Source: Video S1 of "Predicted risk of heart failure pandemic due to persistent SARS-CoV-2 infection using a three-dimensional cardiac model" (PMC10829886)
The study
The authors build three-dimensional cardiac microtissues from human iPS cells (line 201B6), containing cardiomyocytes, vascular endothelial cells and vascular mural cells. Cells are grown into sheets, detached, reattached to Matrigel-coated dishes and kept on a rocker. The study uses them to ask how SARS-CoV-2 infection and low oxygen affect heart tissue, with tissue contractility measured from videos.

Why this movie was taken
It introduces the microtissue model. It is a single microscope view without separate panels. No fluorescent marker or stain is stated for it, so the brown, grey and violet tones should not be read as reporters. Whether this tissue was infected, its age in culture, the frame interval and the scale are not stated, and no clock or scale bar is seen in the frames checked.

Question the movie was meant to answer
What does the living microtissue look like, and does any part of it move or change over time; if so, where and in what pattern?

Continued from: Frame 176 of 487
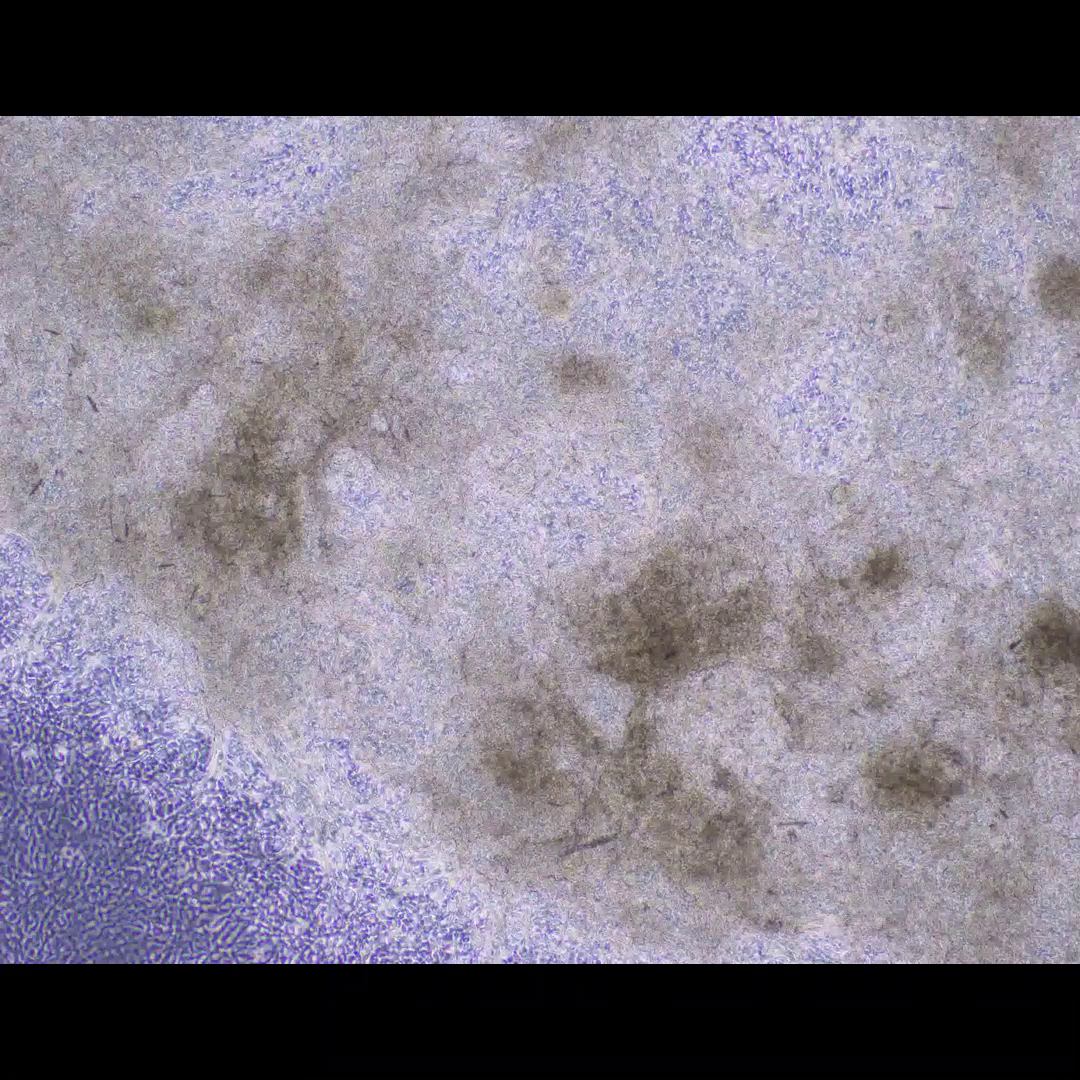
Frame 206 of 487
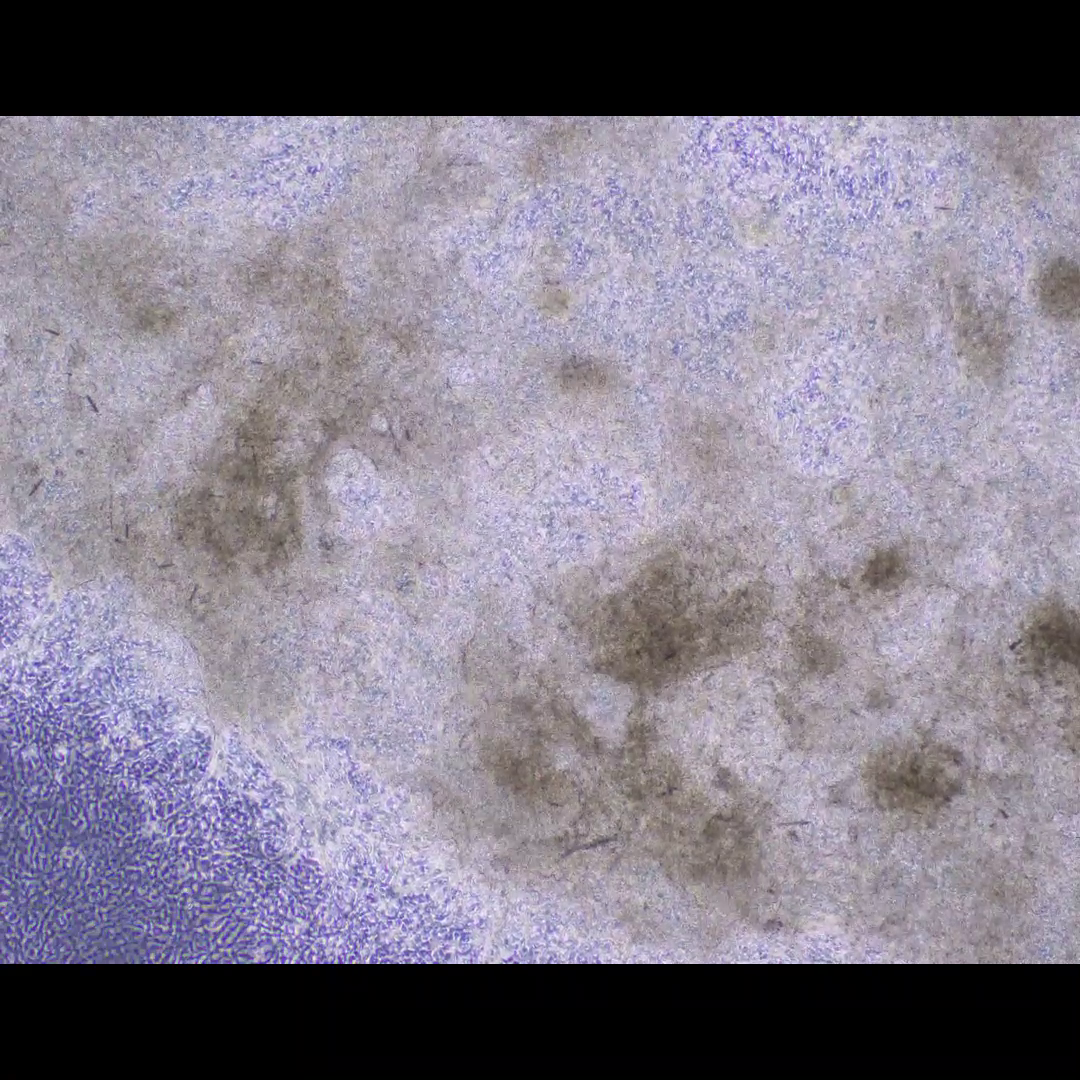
The tissue beats for a fourth time, starting near frame 189, about 59 frames after the last onset. The region around the rounded body moves first, and by about frame 194 nearly the whole sheet is displaced. The rounded body and the isolated dense patch go away from the large dense cluster, then swing back past rest toward it around frame 200. At frame 206 a small displacement remains across the sheet, so relaxation is not quite finished. The flank's border is pulled inward with the beat and its interior stays still.

The even spacing strengthens the case for regular, spontaneous beating driven by one stable pacemaker, near the body or upstream of it. The pull reaches its peak within about five frames and takes longer to fade. In cardiomyocytes generally, calcium release is faster than its re-uptake, and elastic recoil follows that slower fall in force. Altered grain persists after the motion and is more likely compression than contraction.

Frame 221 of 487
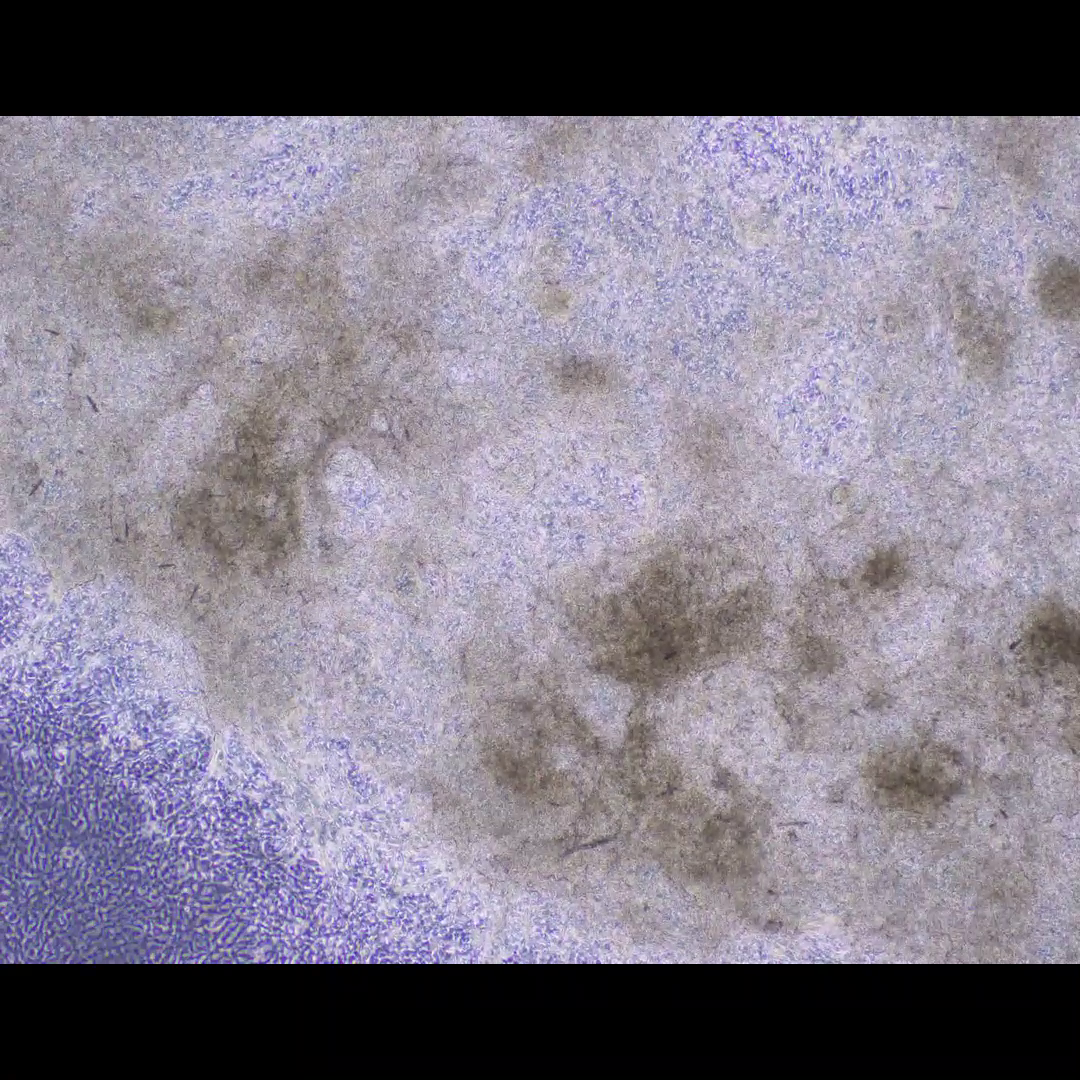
The tissue finishes relaxing in this interval. A small displacement left over from the last beat fades across the whole sheet during the first several frames, and by frame 221 the rounded body, the isolated dense patch, the dense clusters and the flank's border are back at rest. Grain and the faint ring outlines near the far patches sharpen slightly without moving, which is probably compression.

Relaxation has a quick phase, already over, followed by this slow tail. In cardiomyocytes generally, the last calcium is cleared slowly, and the matrix can creep back to shape after force has gone; either could give the tail, and this unlabelled view cannot separate them. No delayed contraction follows in any patch. The driving cardiomyocytes are probably in diastole. At about sixty frames per cycle, the next beat should start around frames 248 to 252.

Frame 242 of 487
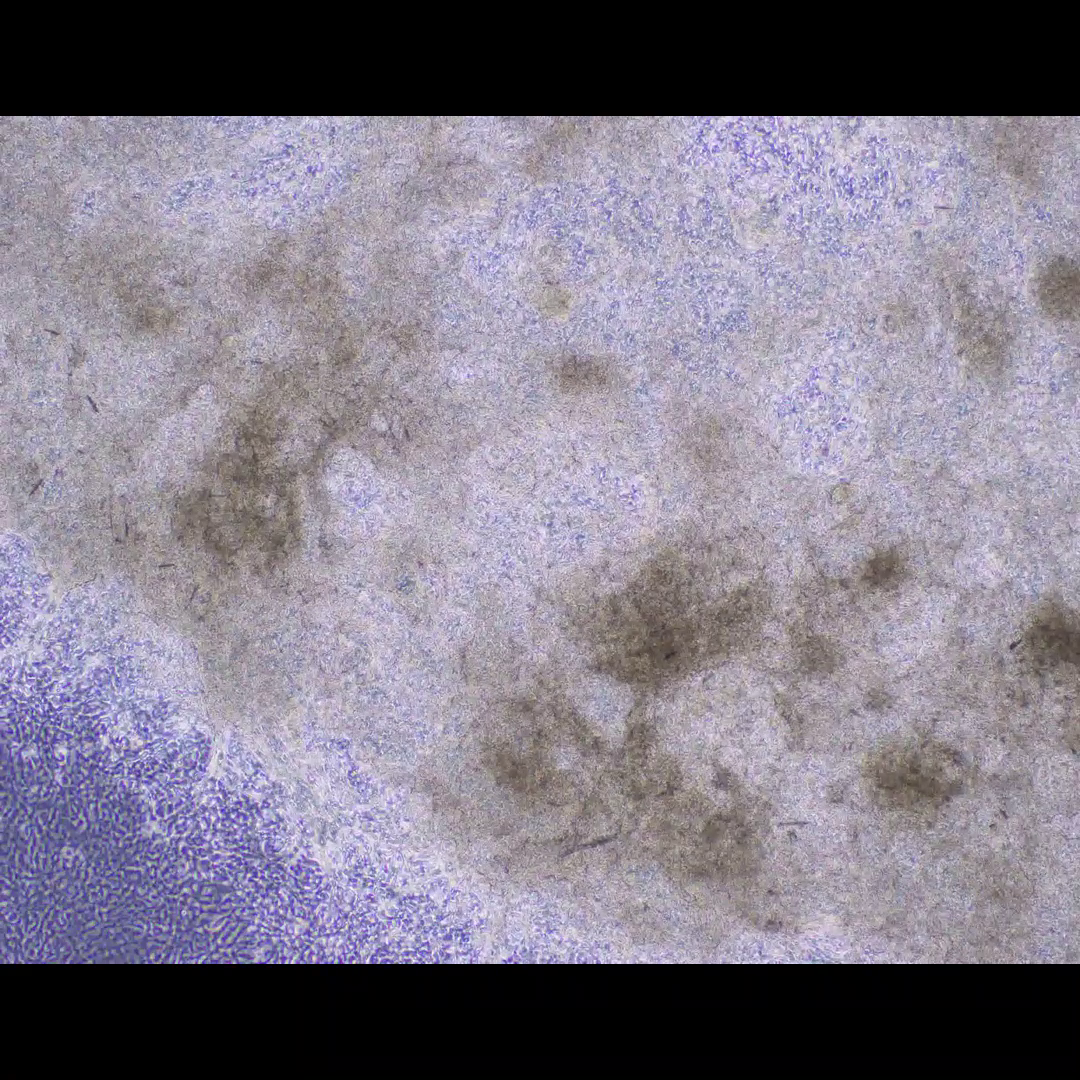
The tissue remains relaxed throughout this interval. The rounded body and the isolated dense patch below it keep their resting positions, and the large dense clusters hold their spacing. At the flank, the boundary and the pale cleft crossing it neither open nor close, so no pull reaches these cells between beats. Slight changes in their grain have no consistent direction and are no larger than compression flicker.

This quiet stretch ends before the next predicted pull, so it fits the roughly sixty-frame rhythm without testing it. With no extra twitch seen, there is no sign of a second, faster pacemaker moving this part of the sheet. The cardiomyocytes driving the beat are probably late in diastole, their membranes drifting toward threshold. Cells elsewhere could still be firing without visible shortening, which an unlabelled view cannot detect.

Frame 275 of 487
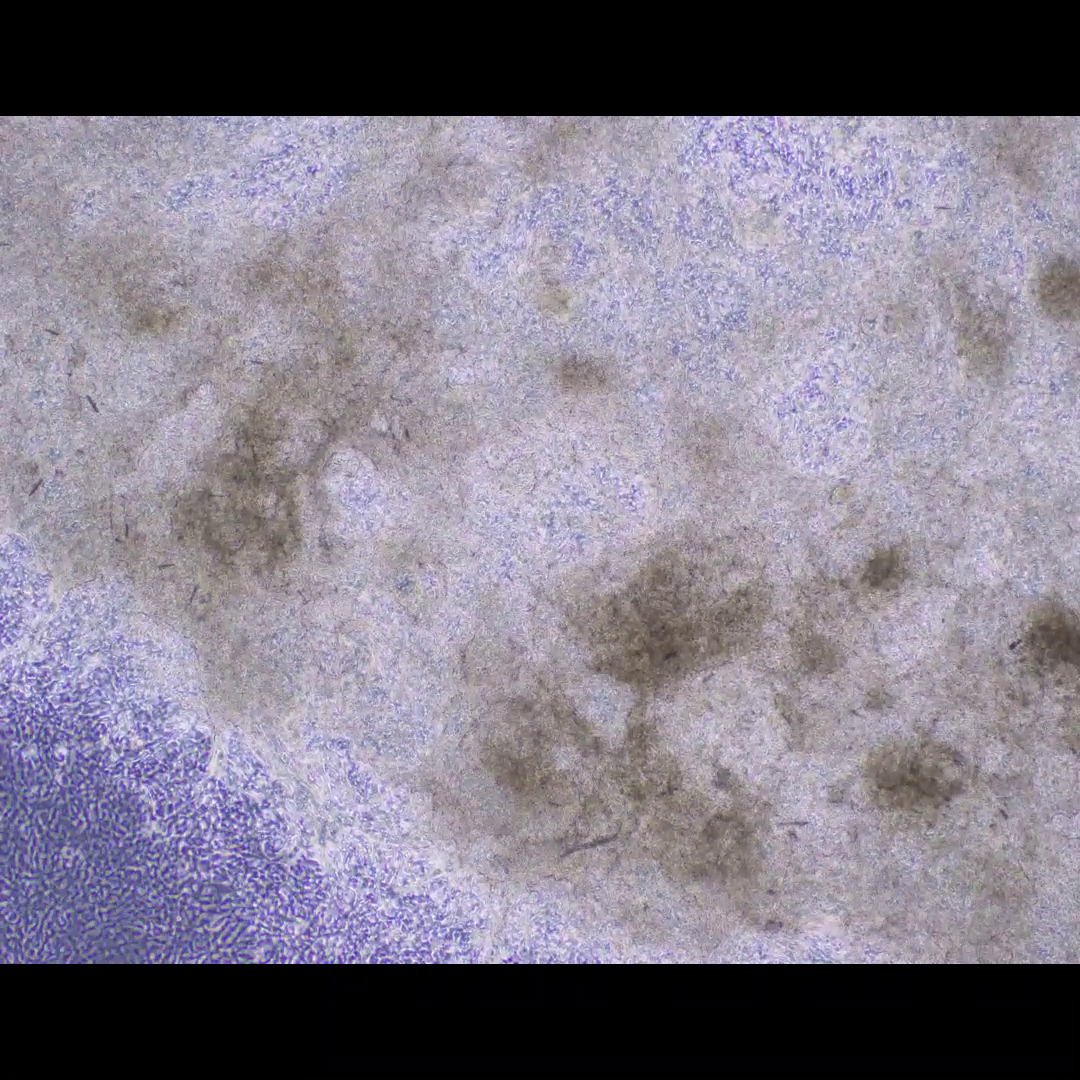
The tissue beats again on schedule, starting at about frame 250, some 61 frames after the last onset. The tissue around the rounded body moves first, and by frame 256 nearly the whole sheet is displaced, including the large dense cluster and the flank's border. By frame 259 the rounded body and the isolated dense patch cross their resting positions, but the beat is not over: they continue toward the cluster while the middle of the sheet shortens, and the tissue settles only by about frame 270 to 273.

A prediction met in place, direction and timing makes regular spontaneous cardiomyocyte beating the best explanation. The beat and its recovery occupy about 20 to 23 frames, so the tissue rests for nearly two-thirds of each cycle. A pacemaker sets that long interval, while calcium release and re-uptake set the shorter twitch. The reversal again fits early shortening near the body followed by later shortening toward the middle. The pacemaker itself may lie outside the view.

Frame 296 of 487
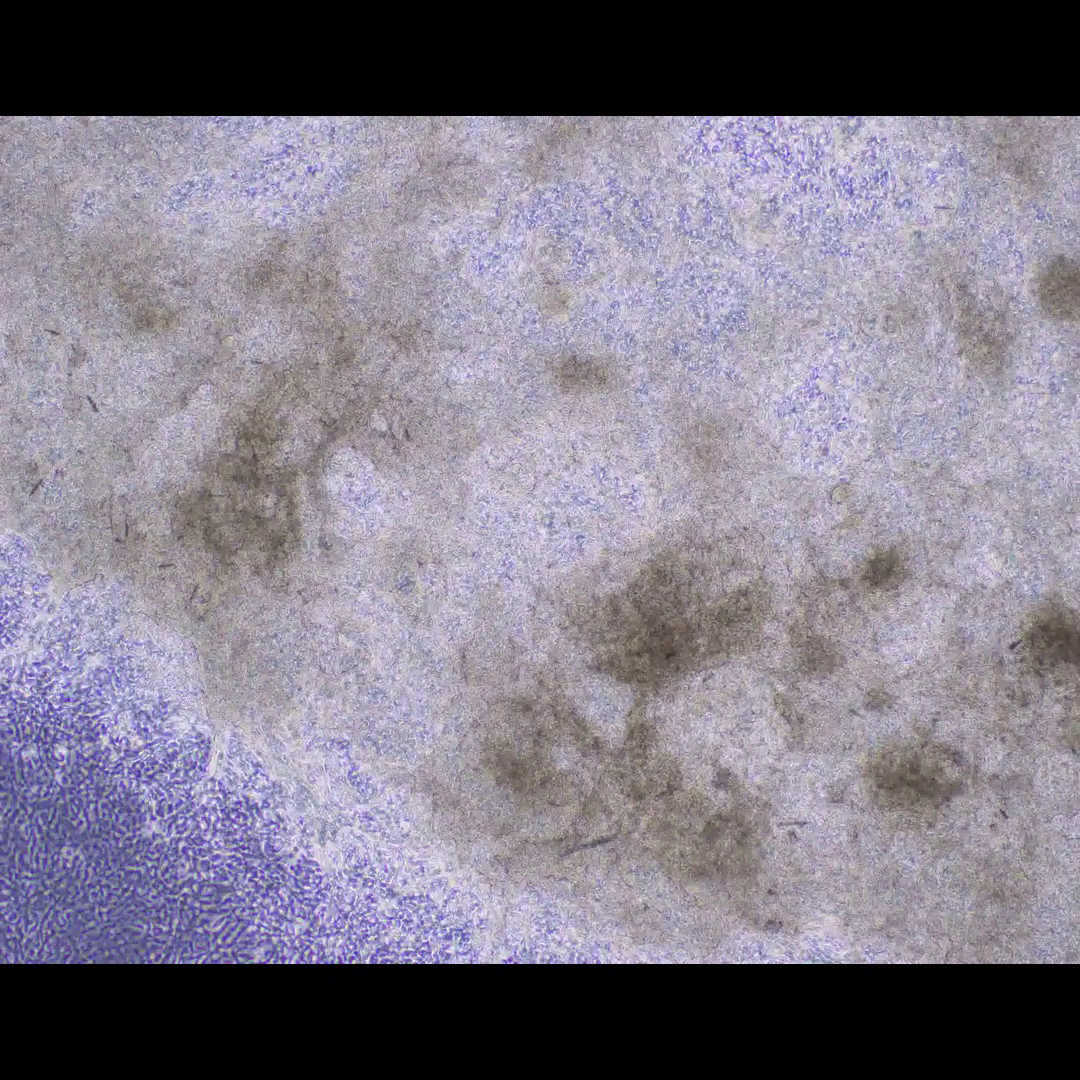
The tissue stays relaxed between beats. The rounded body and the isolated dense patch below it hold the positions they regained after the last pull, and their distance from the large dense cluster does not change. The cluster's neighbours and the boundary with the thinner flank also stay put, so relaxation was already complete and no extra or delayed twitch appears anywhere at this sampling. Small changes in grain around the patch flicker without direction and look like compression.

A quiet stretch here is what the roughly sixty-frame rhythm predicts, so it fits that rhythm without testing it. The repeated return to the same resting positions suggests elastic recoil of matrix and neighbouring cells, with no visible residual shortening building up from beat to beat. The driving cardiomyocytes are probably in diastole, with calcium back in their stores and their membranes moving slowly toward threshold. The next pull should come around frames 310 to 320.

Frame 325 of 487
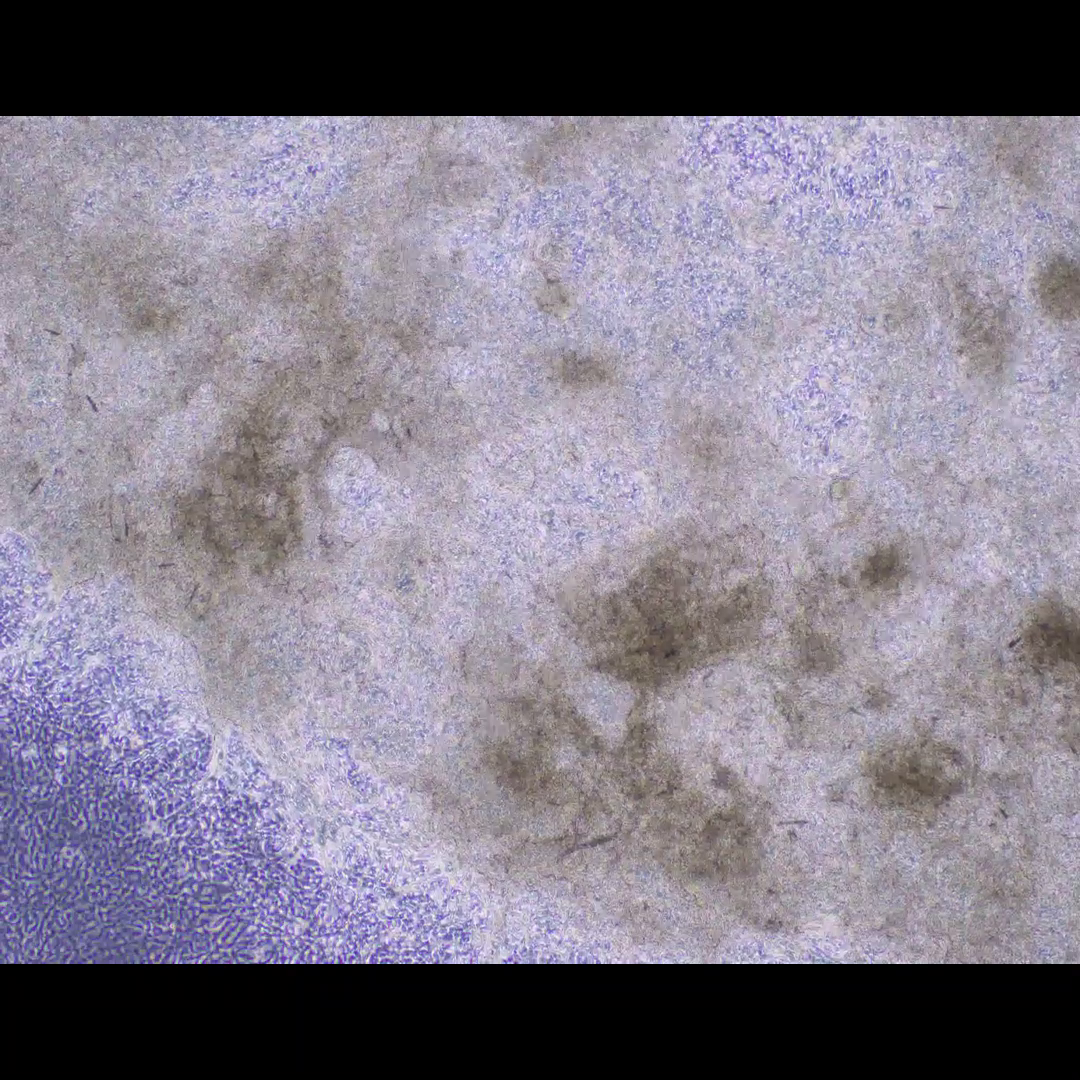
The tissue begins another beat, later than the rhythm predicted. It stays at rest until about frame 322. At frame 323 the tissue around the rounded body starts to move, and by frame 325 most of the sheet is displaced: the body and the isolated dense patch sit farther from the large dense cluster, and the cluster and the ring-shaped profile beyond it are pulled the same way by smaller amounts. The flank's interior stays still, and relaxation has not yet been seen.

This onset comes about 73 frames after the last, against 59 to 61 for earlier cycles. Beat-to-beat variation is known in spontaneously active iPS-derived cardiomyocytes (PMC6773847), and a slower diastolic depolarisation could explain one long cycle, but it does not show that the tissue is slowing. The beat starts in the same region and spreads the same way as before, which argues against a different pacemaker taking over.

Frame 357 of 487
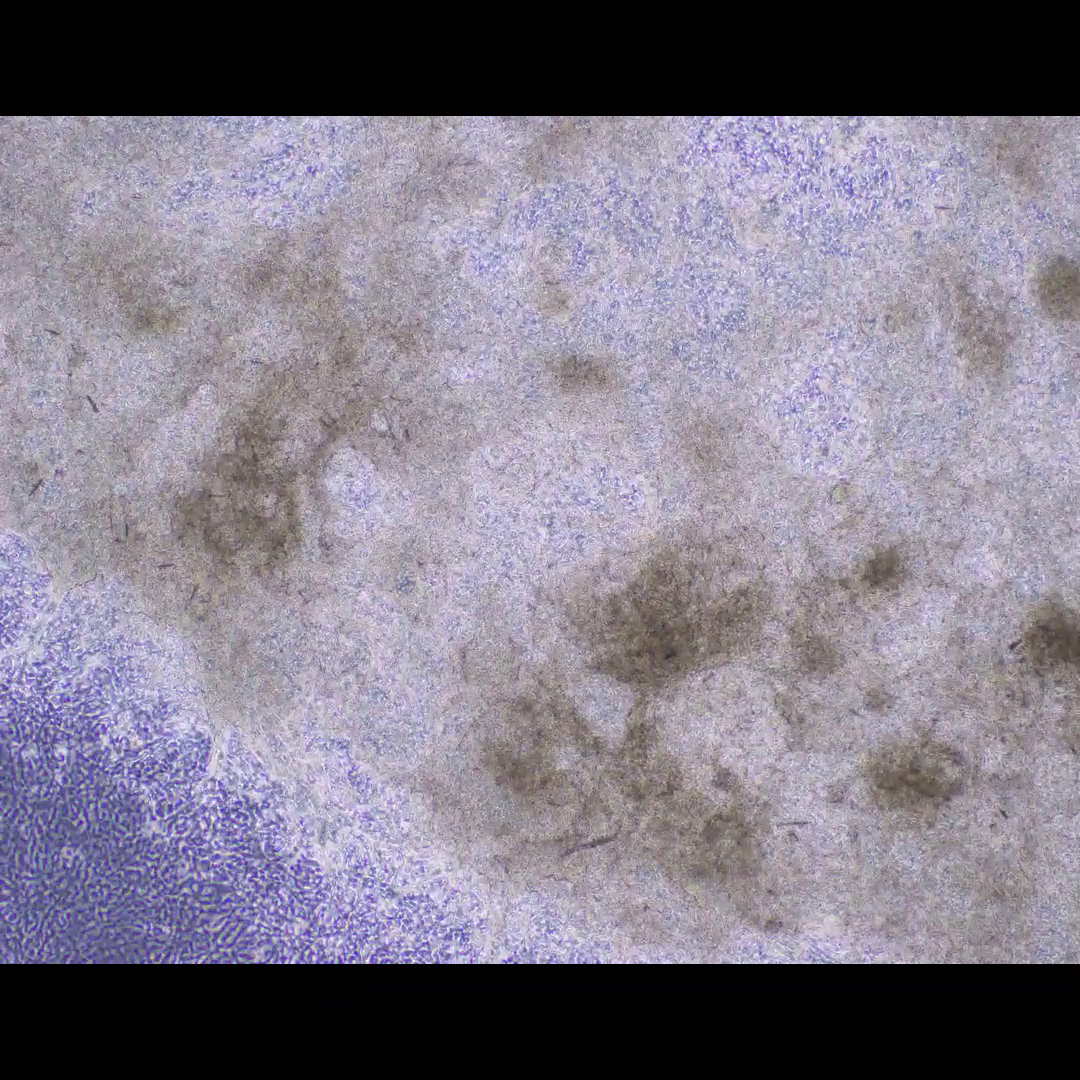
The tissue completes this beat. The whole sheet is still contracted at frame 330, with the large dense cluster and the flank's border displaced along with the rounded body and the isolated dense patch. By about frame 336 the body and patch have swung past rest toward the cluster, while the paler tissue between the two largest dense clusters is at its shortest, and the sheet settles by about frame 342.

The twitch therefore looks like earlier ones even though its cycle started late. In cardiomyocytes generally, the interval between beats and the length of the twitch are set largely separately, by diastolic depolarisation and by calcium release and re-uptake, so the delay probably lay in the pacemaker rather than in slower relaxation. The ring-shaped profile also moves with the beat and returns, confirming that the pull reaches well beyond the body and patch. With most cycles at about 60 frames, the next beat should start around frames 383 to 395.

